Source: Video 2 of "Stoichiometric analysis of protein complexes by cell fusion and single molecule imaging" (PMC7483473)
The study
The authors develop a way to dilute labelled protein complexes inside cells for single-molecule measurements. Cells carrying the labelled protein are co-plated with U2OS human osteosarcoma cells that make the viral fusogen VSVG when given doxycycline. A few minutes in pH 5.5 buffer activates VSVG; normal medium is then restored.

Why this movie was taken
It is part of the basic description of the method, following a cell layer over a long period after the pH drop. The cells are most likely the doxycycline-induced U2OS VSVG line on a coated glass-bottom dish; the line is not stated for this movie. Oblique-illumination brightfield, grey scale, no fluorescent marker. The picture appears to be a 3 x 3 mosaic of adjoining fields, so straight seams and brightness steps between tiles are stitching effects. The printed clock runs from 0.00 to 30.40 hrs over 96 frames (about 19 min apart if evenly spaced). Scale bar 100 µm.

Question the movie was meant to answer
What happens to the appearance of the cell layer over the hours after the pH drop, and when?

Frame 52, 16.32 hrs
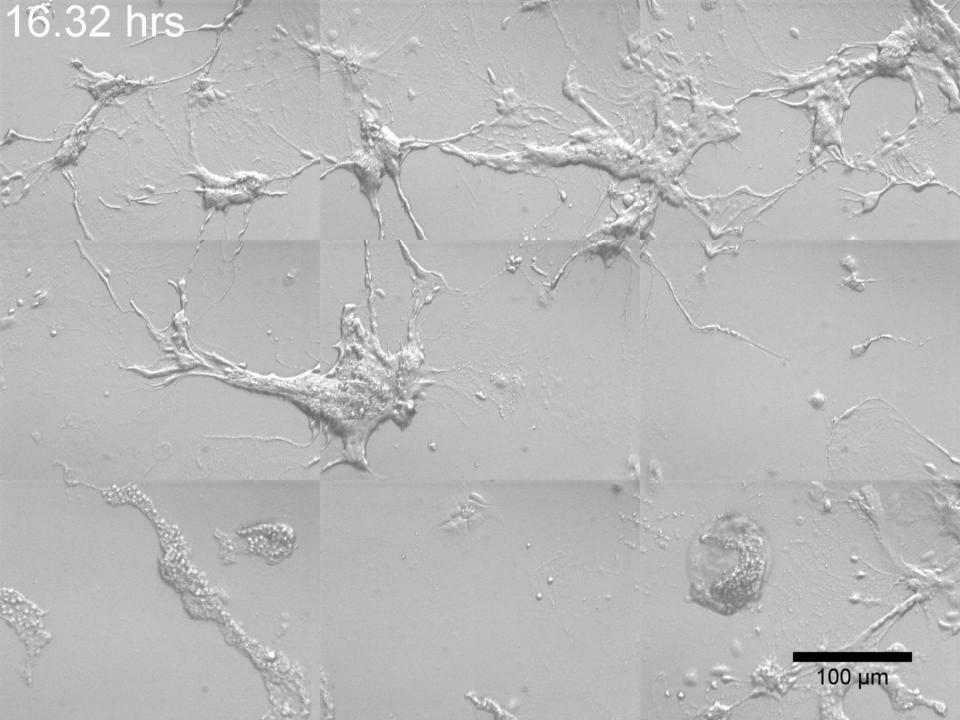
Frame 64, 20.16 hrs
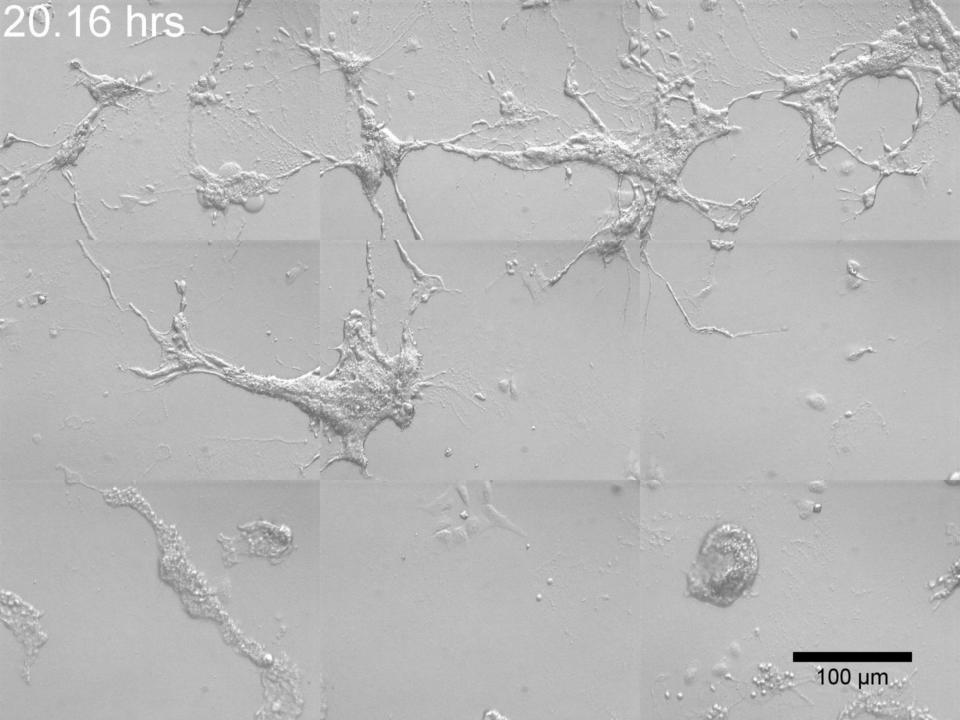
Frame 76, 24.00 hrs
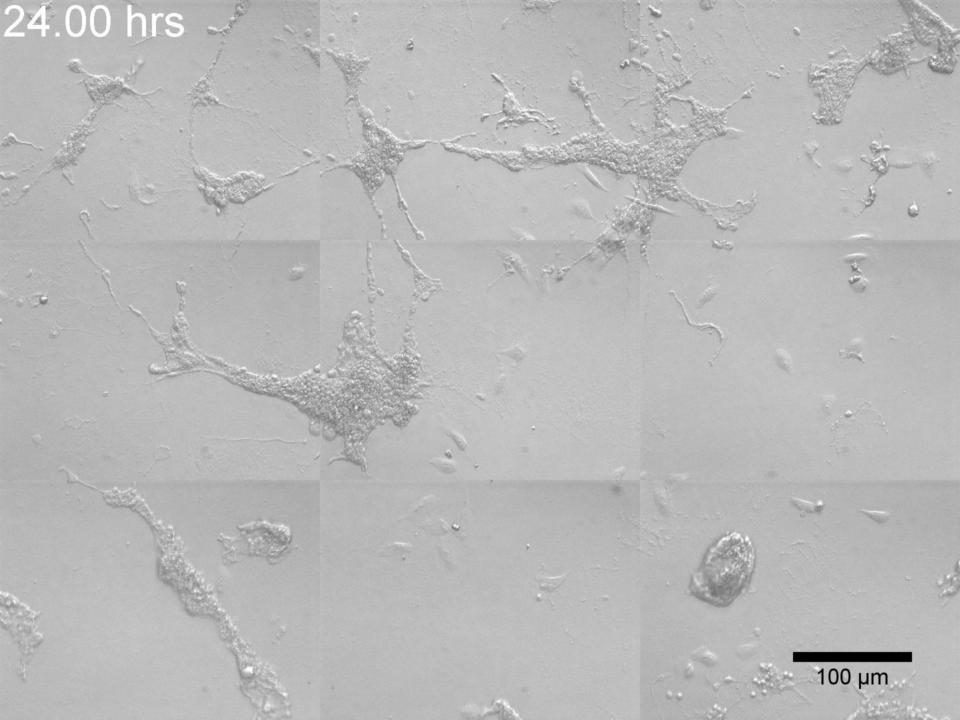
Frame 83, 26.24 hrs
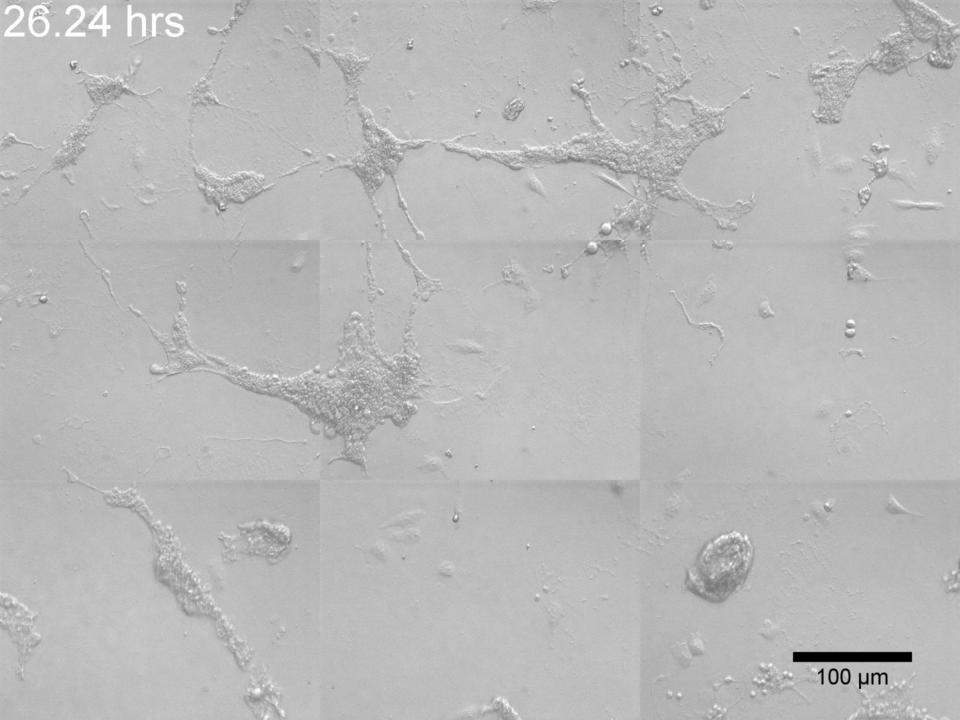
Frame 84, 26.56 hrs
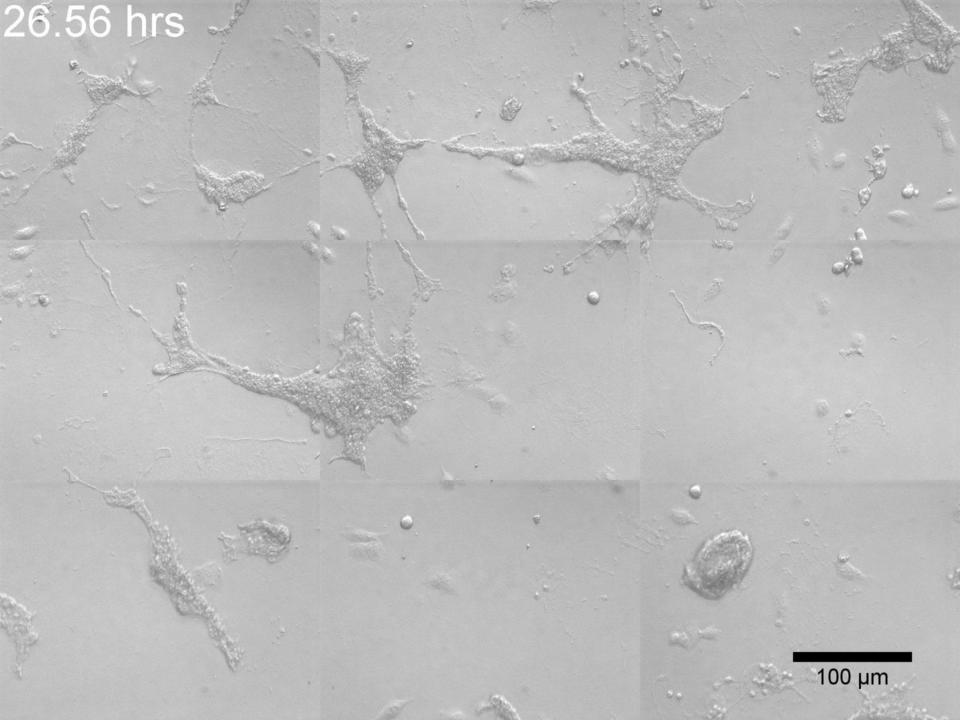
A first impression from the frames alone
Separate motile cells emerge from material left on the glass and outlive the syncytium. Seen: small elongated bodies stay attached while the thick edge withdraws. One low patch resolves into separate outlines by about 17.6 hrs and spreads as thin, tapering cells from about 18.9 hrs, while the large masses later blister and collapse. Inference: some cells lay within or beneath the sheet without joining it, or are small fusion products. If unfused, an apparently continuous fused layer hides a resistant minority, which matters for a method that assumes dilution through one shared cytoplasm.

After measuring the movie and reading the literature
Single cells outlive the giant fused cell
After a cell layer fuses into one giant sheet, peels off the glass and dies, roughly 35 ordinary-sized cells in the field stay on the glass, many crawl and one clearly divides; the film cannot tell whether they never fused or broke off as small pieces.

What cannot be settled comes first. Nothing in this movie labels nuclei, membranes or parent cells, and no survivor can be followed back to clock zero, because vacuoles fill the sheet from about 4 to 10 h. Whether the survivors never fused is therefore untested.

What is seen is firm. The paper describes fusion, detachment and mass death at about 20 h. At 24.3 h I count about 35 cell-like bodies on the cleared glass, perhaps 4-8% of the starting cells. About 14 were in place when the sheet uncovered them; the rest were not traced.

The clearest case is one low patch uncovered at 10.6-11.8 h. It stays put for five hours, develops outlines by about 17 h, and opens into about six thin cells that separate. Two tracked cells, one from the patch, moved 41 and 64 um net in 4.5-4.8 h, while a fixed speck moved 1 um. Meanwhile the central mass blisters at 21.8 h and goes quiet, while the patch area stays active. One cell of about 35 clearly divides at 26.24 h into two equal spheres; two other events are uncertain. Frames 84-94 repeat one image and are not used.

I favour cells that never joined the shared cytoplasm, at about 55%. They are small, scattered, and one divides, whereas VSV-G-fused cells in related work are largely arrested and coexist with non-fused cells. Video 3 shows unmixed spots to 106 min, though dark ones may be gaps. The authors avoided regions with unfused fluorescent cells, so they knew of them.

Three sequences speak against it. The patch looks like one body for hours. One round body, larger than a dividing cell, becomes two crawling cells without a seen mitosis. The clearly dividing cell began as a stump tethered to the sheet. Early bumps in a clear window vanished with the sheet, so persistence of a bump proves little. Small fusion products or torn fragments therefore keep about a third of the probability; in published VSV-G work 5-12% of fused cells did not stay intact.

'Resistant' is unsupported. Incomplete fusion is ordinary, so this is a new case of a known kind. What is left as new is watching separate cells emerge, and one divide, as a giant fused sheet dies, in one field of one dish. The consequence for the method is modest, since measurements were made at 1-2 h.

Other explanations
1) Small fusion products or torn fragments that separate into cells (about 33%, and a mixture with the favoured view is quite possible). For: 3 sequences (patch, splitting body, tethered stump); PMC8302681 found 88-95% of fused cells intact, so 5-12% not, across SUM-159, U2OS and 293T. Against: small survivors, clean division, and the larger masses followed shed no cells that I saw; two unfused neighbours pressed together would look like the splitting body.
2) Cells that settled or crawled in from outside (about 8% as the main source). Excluded for the ~14 traced in place; open for the other ~20.
3) Passive debris (about 2%). Excluded for the tracked and dividing cells; about 9 of 37 motion-flagged objects are of this kind.
4) Stitching, drift or duplicated-frame artefact (about 2%). Fixed speck 1 um, frozen frames score 0; a few cells on seams appear twice, so the count is approximate.

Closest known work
Nearest: PMC8302681 (opened): VSV-G fusion by brief acid wash in SUM-159, U2OS and 293T. Same: non-fused cells beside syncytia in one dish; fused cells arrest; 88-95% of fused cells stay intact. Differs: smaller syncytia, transient transfection. Left as new here: in one dish, separate cells are watched emerging as a near-confluent giant syncytium detaches and dies, and one divides.
PMC10320956 (opened): multinucleated bone-marrow cells bud or burst into single-nucleus cells by time-lapse. Same: small cells separating from a multinucleate body. Differs: no viral fusogen, nuclei stained.
PMC4436471 (opened): VSV-G H162R tumour killing via syncytia; passages read say nothing of single-cell survivors.
PMC509293 (abstract only): salamander muscle fibres cellularise.
PMC10940750 (abstract only): HERV-W fusogen syncytia die within days.
PMC3900640 (abstract only): electrofusion products contain unfused cells.

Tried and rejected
Back-tracing to clock 0: failed for all survivors; a raised cluster at the patch site lasts to about 3.8 h, then texture hides it. Early bumps near (560,405), followed to about 11.8 h, vanish with the sheet, so persistence of a bump does not predict a survivor; this counts against using the patch-site cluster as proof. An oval body near (845,412) stays on the glass but ends as a speck, so not every body left behind survives. Last 4 h for proliferation: rejected, duplicated frames. Video 3 dark spots as proven unfused cells: rejected; its stated 40 x 40 um field cannot be right either. Earlier eye estimate of 25-30 cells: replaced by about 35 after the numbered check. Slipped automatic tracks not used.

